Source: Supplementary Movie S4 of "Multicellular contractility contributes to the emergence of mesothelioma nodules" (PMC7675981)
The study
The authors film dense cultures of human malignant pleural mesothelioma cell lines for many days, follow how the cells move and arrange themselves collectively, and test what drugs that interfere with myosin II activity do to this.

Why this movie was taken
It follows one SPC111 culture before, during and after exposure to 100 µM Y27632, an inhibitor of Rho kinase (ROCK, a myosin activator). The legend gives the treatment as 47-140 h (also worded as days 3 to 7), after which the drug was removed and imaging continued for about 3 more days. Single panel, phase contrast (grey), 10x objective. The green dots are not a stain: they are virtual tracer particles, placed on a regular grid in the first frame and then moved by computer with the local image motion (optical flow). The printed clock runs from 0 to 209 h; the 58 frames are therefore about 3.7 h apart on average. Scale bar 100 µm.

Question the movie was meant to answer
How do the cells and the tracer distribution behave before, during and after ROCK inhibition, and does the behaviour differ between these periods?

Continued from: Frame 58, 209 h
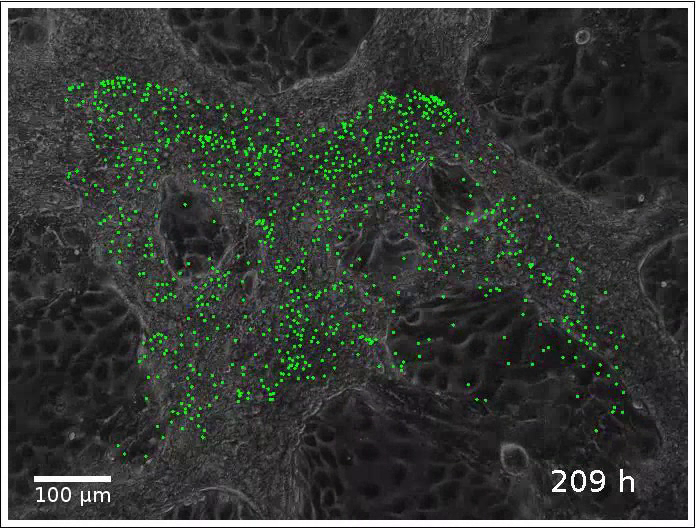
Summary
SPC111 cells form a mechanically connected sheet, in which ROCK-driven myosin tension normally pulls against adhesion to neighbours and substrate. At 0 h the cells are confluent. Through 44 h, untreated, they drift in small groups by about a cell diameter, and loose convergence zones and raised patches appear. By 48 h, just after stated Y27632 addition, cell borders sharpen, fitting lower tension, although a focus shift could contribute; an untreated companion culture (Movie S3) shows no such change at that time. Under inhibition, movement slows to about 0.5-0.7 µm/h net. Small bunches come and go, but the main dense zones persist and gather slowly. Granular, probably piled-up material with many round bodies spreads, leaving islands of clear polygonal cells by 99-117 h.

By 143 h, about 3 h after stated washout, tracer speed roughly doubles to triples in one interval, borders blur and curved rims form. Thick tissue then draws inward, locally at 2-3 µm/h, probably as ROCK-myosin tension returns; in HeLa cells, normal shape returns within 2 h of Y-27632 withdrawal [PMC3767655]. By 209 h it forms broad connected bands around large islands still covered by joined cells. No spheroid has detached.

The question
Largely answered. Tracer unevenness (variation in counts per 50 µm box, relative to the mean) rises from 0.28 to 0.39 before treatment (0-44 h), to about 0.6 by the end of inhibition (139 h), and to about 1.0 by 205 h. The area enclosed by the tracers stays near its starting value until 125 h, is about 5% smaller at 139 h, and is over a quarter smaller by 205 h. After washout, tracers 100-150 µm apart move together, which they hardly did before. Inhibition thus slows gathering without abolishing it.

The untreated companion culture supplies an age comparison. It starts similarly, is no more uneven at 66 h, but is clearly more uneven by 110-132 h (0.64-0.76 against 0.55-0.60) and moves faster (about 0.75-0.95 µm/h net at 77-132 h). Both end similarly uneven and contracted. This supports a delay by the inhibitor that reverses on removal, rather than contraction created by washout. Each tracer movie shows one field, and medium was handled at both switches, so the sizes of these differences are uncertain.

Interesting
First, thick tissue withdraws while joined polygonal cells remain in the widening islands (154-209 h). A contracting upper layer may slide over, or peel away from, an attached basal layer. I am moderately confident that cells remain, less so about two layers. Confocal stacks with sparsely labelled cells would test this.

Second, islands emerge during inhibition (99-117 h), and several still occupy similar places at 154 h. The untreated culture also develops raised bands and islands, so low tension is not needed to set such a pattern; crowding, piling-up or cell death may do so. Confidence is moderate for the continuity, low for the cause. Death and proliferation reporters in both conditions would help.

Third, several small islands enclosed by thick tissue narrow or close by 209 h, whereas those at its periphery widen. Curved rims could carry tension that closes enclosed islands, or thick tissue may simply crowd inward. Confidence is low, because the mid-left island reopened temporarily and a larger enclosed island in the untreated culture stayed open. Laser cuts across rims, with myosin imaging and local ROCK inhibition, could distinguish these.

